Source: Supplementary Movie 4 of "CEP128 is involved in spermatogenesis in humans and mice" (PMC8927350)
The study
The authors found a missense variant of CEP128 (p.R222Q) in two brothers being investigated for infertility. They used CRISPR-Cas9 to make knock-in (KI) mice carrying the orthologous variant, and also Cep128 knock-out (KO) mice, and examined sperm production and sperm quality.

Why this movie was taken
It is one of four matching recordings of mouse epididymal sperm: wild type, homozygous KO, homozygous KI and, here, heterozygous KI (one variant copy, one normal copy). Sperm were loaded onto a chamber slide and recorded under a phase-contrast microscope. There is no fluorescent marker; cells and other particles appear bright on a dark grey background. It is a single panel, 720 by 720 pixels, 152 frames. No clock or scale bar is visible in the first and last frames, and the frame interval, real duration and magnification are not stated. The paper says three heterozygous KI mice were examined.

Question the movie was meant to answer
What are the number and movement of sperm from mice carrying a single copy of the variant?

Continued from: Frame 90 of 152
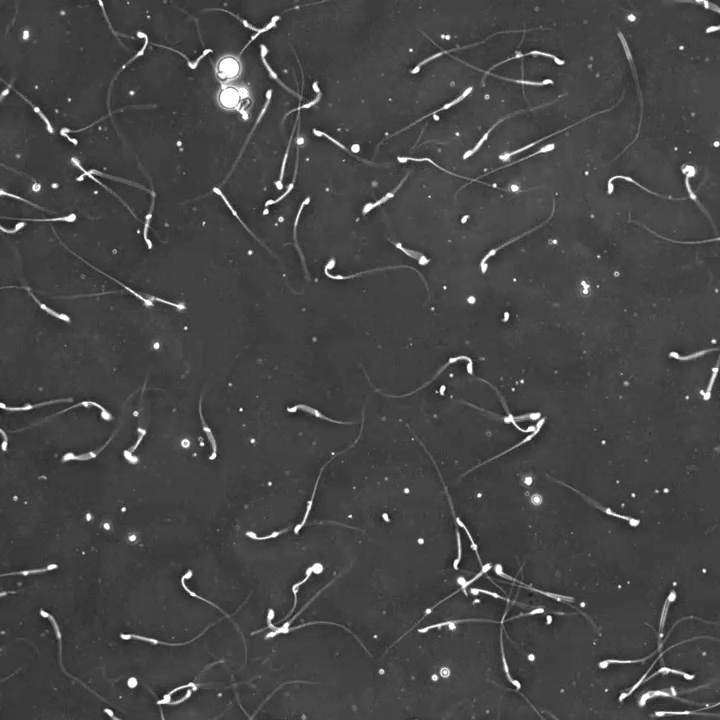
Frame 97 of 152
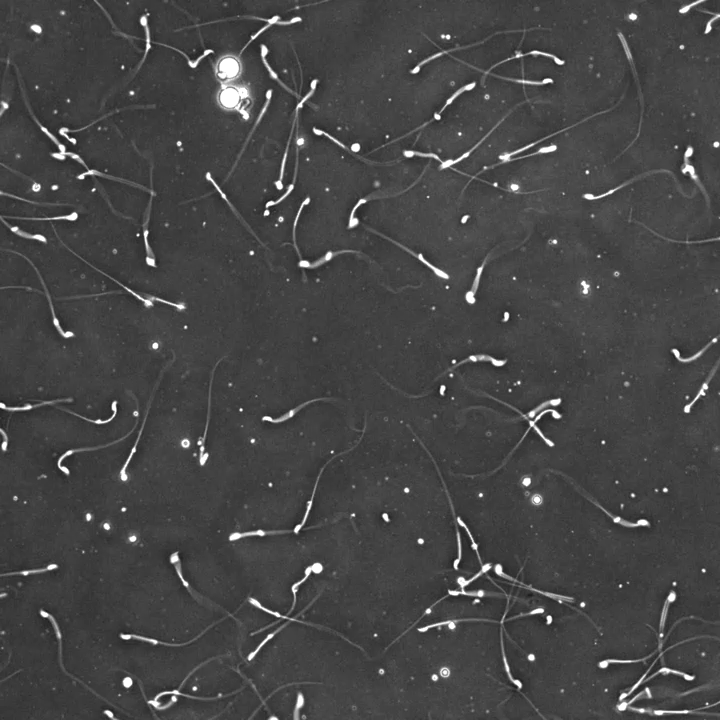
These heterozygous sperm beat at differing apparent rates, as expected if each axoneme runs its own dynein cycle. The central swimmer hooks to the same side about every three frames. The left-heading sperm above it takes about five frames to go from hook through a blurred sweep to straight and back. In matching shapes, each gains roughly a tenth of a cell length or less per cycle, so cells with similar strides could still differ in speed through beat rate. Coarse sampling could distort both rhythms.

The crossed pair beside the bent-necked cell now parts: both keep bending and their heads swing well apart, with only the midpieces crossing. This supports a passing contact and suggests their poor net advance came from mutual hindrance, not failing motors. The three sperm crossing to the right likewise fan their heads apart as they advance.

The bent-necked and long immotile sperm still have not moved, so motility remains mixed.

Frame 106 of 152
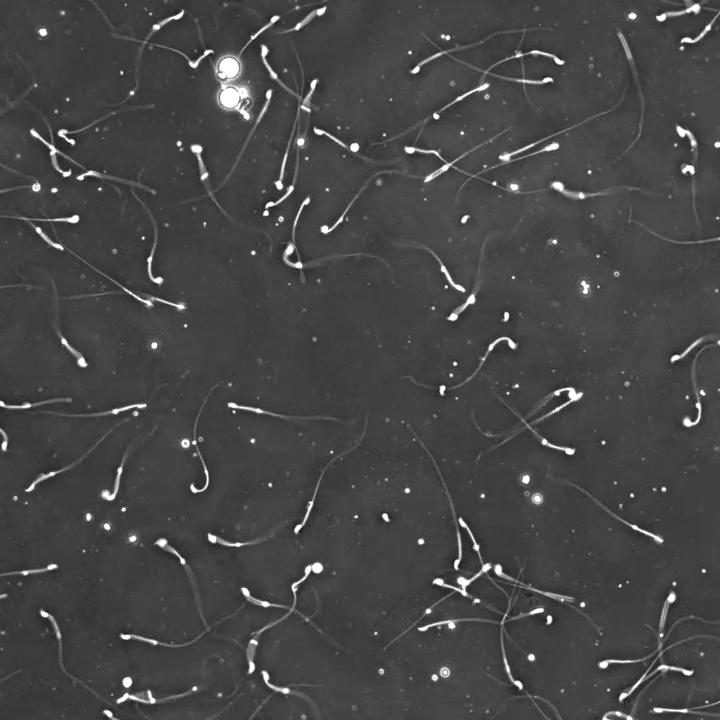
Several heterozygous sperm now show bends to both sides, as expected when dynein activity alternates across an intact axoneme. The right-heading swimmer at the left hooks its neck upward, straightens, hooks downward and reopens; between its straight shapes, the head gains about a tenth of a cell length. Mouse sperm often roll in step with the beat (PMC4354980), so a one-sided beat in a rolling cell could look the same. The downward-heading sperm nearby first bows its tail one way, straightens, then folds into an S with the midpiece and principal piece curved oppositely. Two opposed bends on one flagellum fit a wave travelling tailward, though its passage is not resolved.

The central swimmer ends almost straight again, after arching and gaining roughly a fifth of a length. Another sperm pulls away leftward from the long immotile cell, which stays put.

Above the centre, two swimmers meet and cross near their heads, probably by chance. The bent-necked sperm also remains fixed, so sustained swimming and an immotile fraction still coexist.

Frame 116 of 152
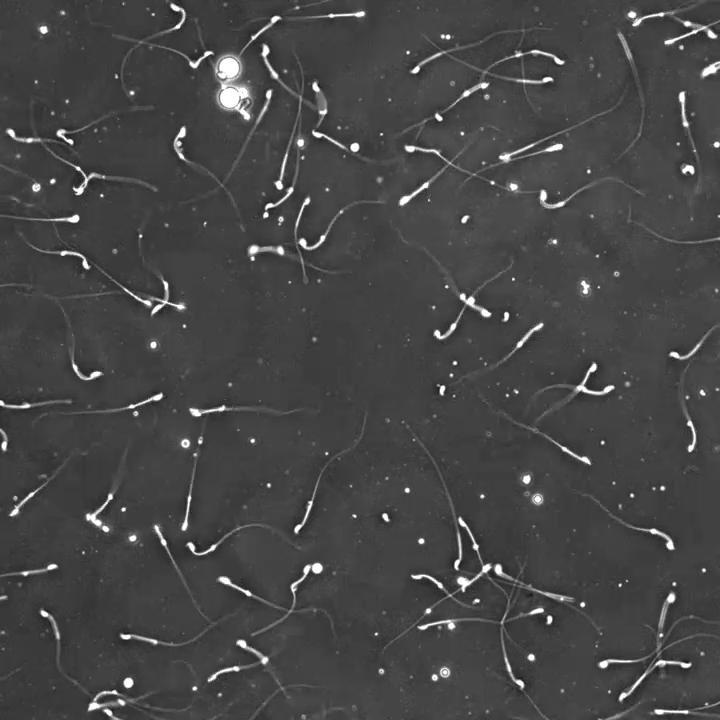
Bends to alternate sides now recur in several of these heterozygous sperm, as expected if dynein activity switches between both sides of the axoneme, although cells rolling between beats could give the same view. The right-heading swimmer at the left hooks downward, straightens, hooks upward and straightens again, its head gaining about an eighth of a cell length. A downward-heading sperm below it reverses its hook too, gaining roughly a fifth between straight shapes. The left-heading central swimmer gains about a third.

Another downward-heading sperm at the left stays almost straight for several frames with hardly any gain, then curls sharply at the neck. This again fits bending, not stored momentum, as the source of movement.

Higher up, a swimmer beats its way over the front of a stationary sperm without displacing it, probably because that cell is stuck to the glass. Above the centre, the two that met remain crossed but now point apart, so contact has not stopped them beating. The bent-necked and long immotile cells remain fixed.

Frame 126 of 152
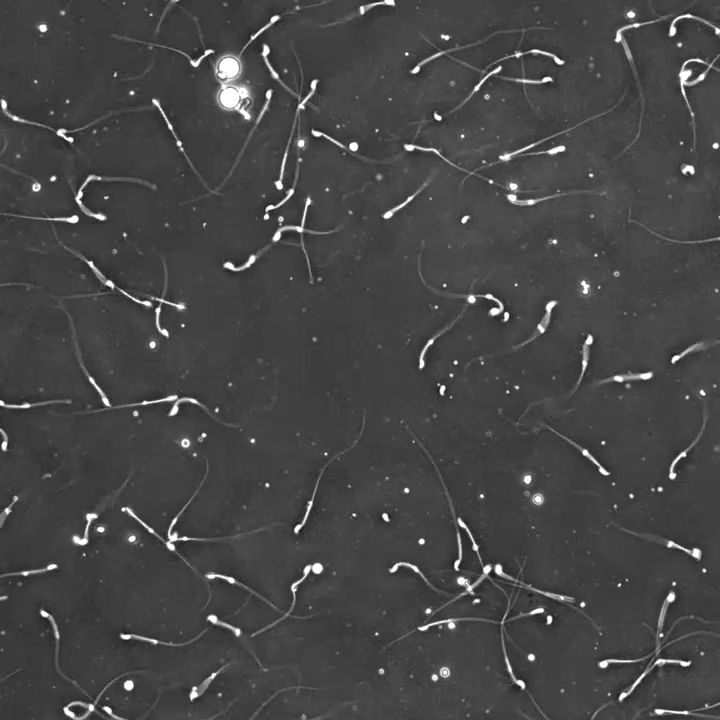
The right-heading heterozygous sperm at the left gives the clearest two-sided beat so far: it arches and hooks its neck downward, straightens, hooks upward and straightens again within about ten frames. Each half of the cycle adds roughly equal progress, totalling about an eighth of a cell length. That fits dynein activity balanced between both sides of the axoneme, although faster beats could be missed and a roll between hooks could disguise a one-sided beat. It now meets a left-heading sperm almost head-on, and such opposed courses again rule out drift.

Chance contacts keep forming and dissolving. The pair right of centre has separated completely, one cell gaining roughly a quarter of a length; the pair above it has moved its heads well apart, leaving only the tails crossed. Below the left swimmers, a downward-heading and a left-heading sperm now meet at their heads while both still bend. Encounters therefore do not stop these flagella.

The long immotile sperm and several in the lower-right group remain fixed, so motility is still mixed.

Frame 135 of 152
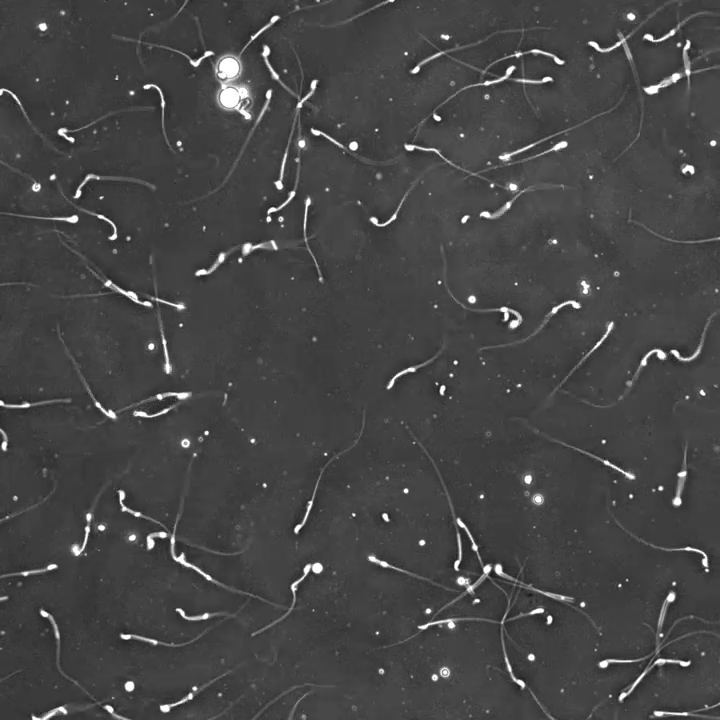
The heterozygous sperm that met head-on at the left now pass each other, each flagellum driving its own cell on in opposite directions. Their midpieces lie side by side, bow apart like mirror images and close up again. Comparing straighter shapes, the left-heading cell gains about a sixth of its length and the right-heading one under a tenth. The mirrored bowing might reflect fluid or contact coupling, but one cycle could be coincidence.

The pair that met at their heads lower down also clears: the left-heading sperm beats past the downward-heading one, leaving only their flagella crossed. Above, a swimmer slides along a stationary sperm without shifting that cell's head, which again suggests adhesion. Another downward-heading sperm opens from a hook to straight and gains about a quarter of a length, part of this being its head swinging into line.

Chance encounters thus rarely stop these cells, so their dynein-driven beating remains robust. The long immotile and bent-necked sperm are still fixed.

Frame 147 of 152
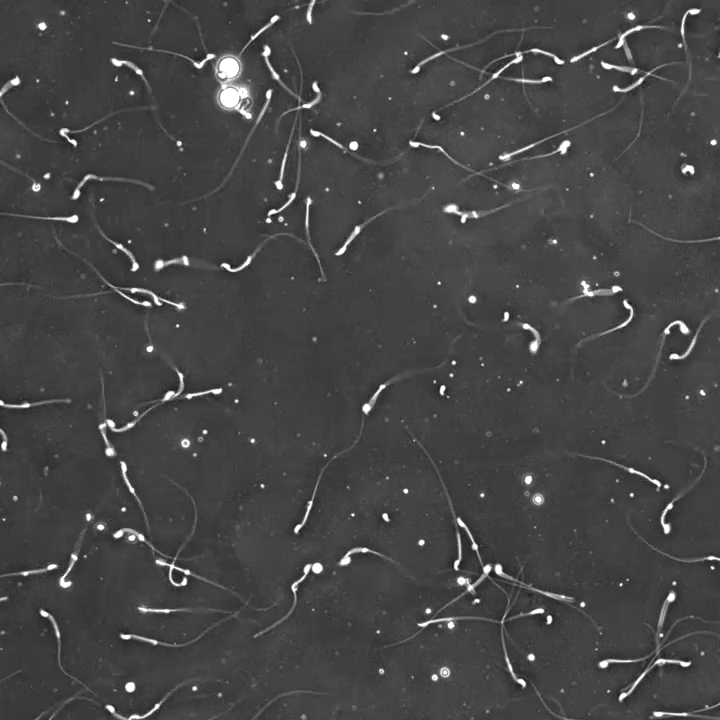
These heterozygous sperm keep propelling themselves through encounters. The head-on pair at the left has cleared: each cell ends about a quarter of a cell length further along its own opposite course, their tails now overlapping. The right-heading cell hooks upward, straightens, arches and straightens again, while its partner stays nearly straight during that arch. This weakens my suggestion that their mirrored bowing reflected coupling; it was probably coincidence, each axoneme running its own dynein cycle.

The downward-heading sperm above them hooks to one side, stays straight for several frames with almost no gain, then hooks to the other. This again fits alternating dynein activity, with progress depending on bending. Another downward-heading cell gains about a quarter of a length and now lies almost head to head with an upward-heading one.

Near the centre, a swimmer gains about a quarter and reaches the tail of the long immotile sperm, whose head has not moved. The bent-necked sperm also stays fixed, so motility remains mixed.

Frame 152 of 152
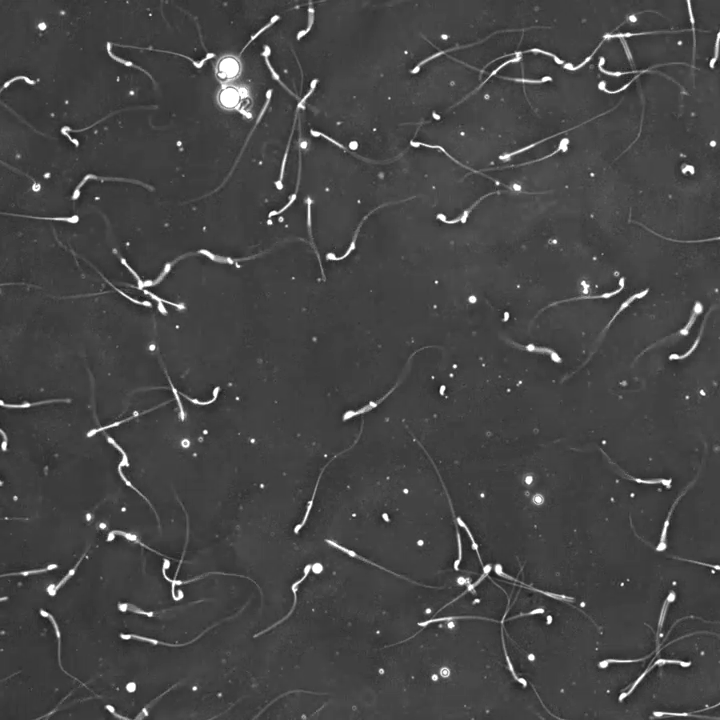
These heterozygous sperm are still swimming at the end of the recording. The central swimmer hooks, opens, hooks to the same side again and reopens, its head gaining about a fifth of a cell length as it clears the tail of the long immotile sperm, whose head has not moved. At the left, a downward-heading cell straightens from its hook and crosses the right-heading one, while the opposed downward- and upward-heading pair bring their heads together with both necks still bending. Above them, a left-heading swimmer meets another cell head to head, with a second swimmer following behind.

Across the movie, plentiful sperm with sustained beating, often seen to bend both ways, suggest that one normal Cep128 copy in the male supports axonemes that assemble and work in many cells. Bent-necked and fixed sperm also lie among the swimmers in the study's wild-type recording, so they are not specific to the variant; adhesion or death could account for them. In the homozygous KI and KO recordings almost every sperm is still, a sharp contrast with this field. Whether sperm number or motile share is fully normal still needs counts from matched samples, and fertilising ability is not tested here.

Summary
Mature sperm swim by flagellar bending, which in sperm generally comes from dynein sliding axonemal microtubules. CEP128 belongs to the centriole from which a spermatid builds that axoneme, so a defect would probably arise before these cells were released. No real times are given, so I use frame numbers.

At frame 1, several dozen sperm, mostly with a head and long tail, were present. By frames 12–30 many were reversing their bends and advancing head first. Opposed courses and stationary neighbours ruled out drift. Frames 30–106 showed repeated hooking and straightening, typically gaining about a tenth to a seventh of a cell length per apparent cycle; progress nearly stopped when cells stayed straight. Bends to alternate sides were clearest at frames 97–126. Sperm repeatedly met, crossed and usually separated (39–147); one pair kept their heads together for about twenty frames. Swimming continued at frame 152, while bent-necked, long immotile and other cells stayed in place throughout, some probably stuck to the glass.

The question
The movie answers this partly. Sperm from this heterozygous KI sample are plentiful, and by a rough count about three-fifths of those with tails are beating at frame 66. Progress is clear at frames 12–30 and swimming persists at 152. The study's other recordings give context: the wild-type field also mixes swimmers with fixed and bent-necked sperm, plus dense clumps absent here, whereas in the homozygous KI and KO fields almost every sperm is still. One normal Cep128 copy in the male therefore appears enough for many working flagella, and the immotile fraction here cannot be pinned on the variant. Because sperm are haploid, about half should carry only the variant; spermatids generally share transcripts through cytoplasmic bridges (PMC1201170), which could explain how such cells are supported, but the movie cannot tell the two kinds apart. Whether number, motile share or speed is fully normal needs equal dilution, a known scale and frame rate, and counts from all three mice. One field cannot give total sperm output, and fertility is not tested.

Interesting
1. Some sperm hook repeatedly to one side (frames 30–51), while others hook to alternate sides (97–126). This could reflect calcium-dependent or uneven dynein activity, but mouse sperm also roll in step with their beat, which lets an asymmetrical beat produce a straight path (PMC4354980) and could make it look two-sided. I am moderately sure of the difference, less of its cause, because sampling may miss bends. High-speed imaging that follows which face of the hooked head is up, with and without calcium buffering, in wild-type and heterozygous sperm, would test it.

2. Several swimmers stay nearly straight for a few frames and barely advance, then bend again (frames 67–72, 80–84, 110–113, 141–145). Dynein activity may pause intermittently. I am fairly sure progress stalls, but unsure that beating does, since it may leave the focal plane. No cell that was fixed from the start was found to begin swimming, so these lulls look different from lasting immotility. Fast three-dimensional flagellar tracking would tell.

3. Bright beads sit partway along the tails of many sperm, including swimmers (frames 1, 30, 106). They are probably retained cytoplasmic droplets, which can be normal in epididymal sperm; similar beads appear on some wild-type sperm, so they need not reflect the variant. Their identity is unconfirmed. Electron microscopy or droplet staining, with counts across genotypes and epididymal regions, would show whether the variant affects maturation.

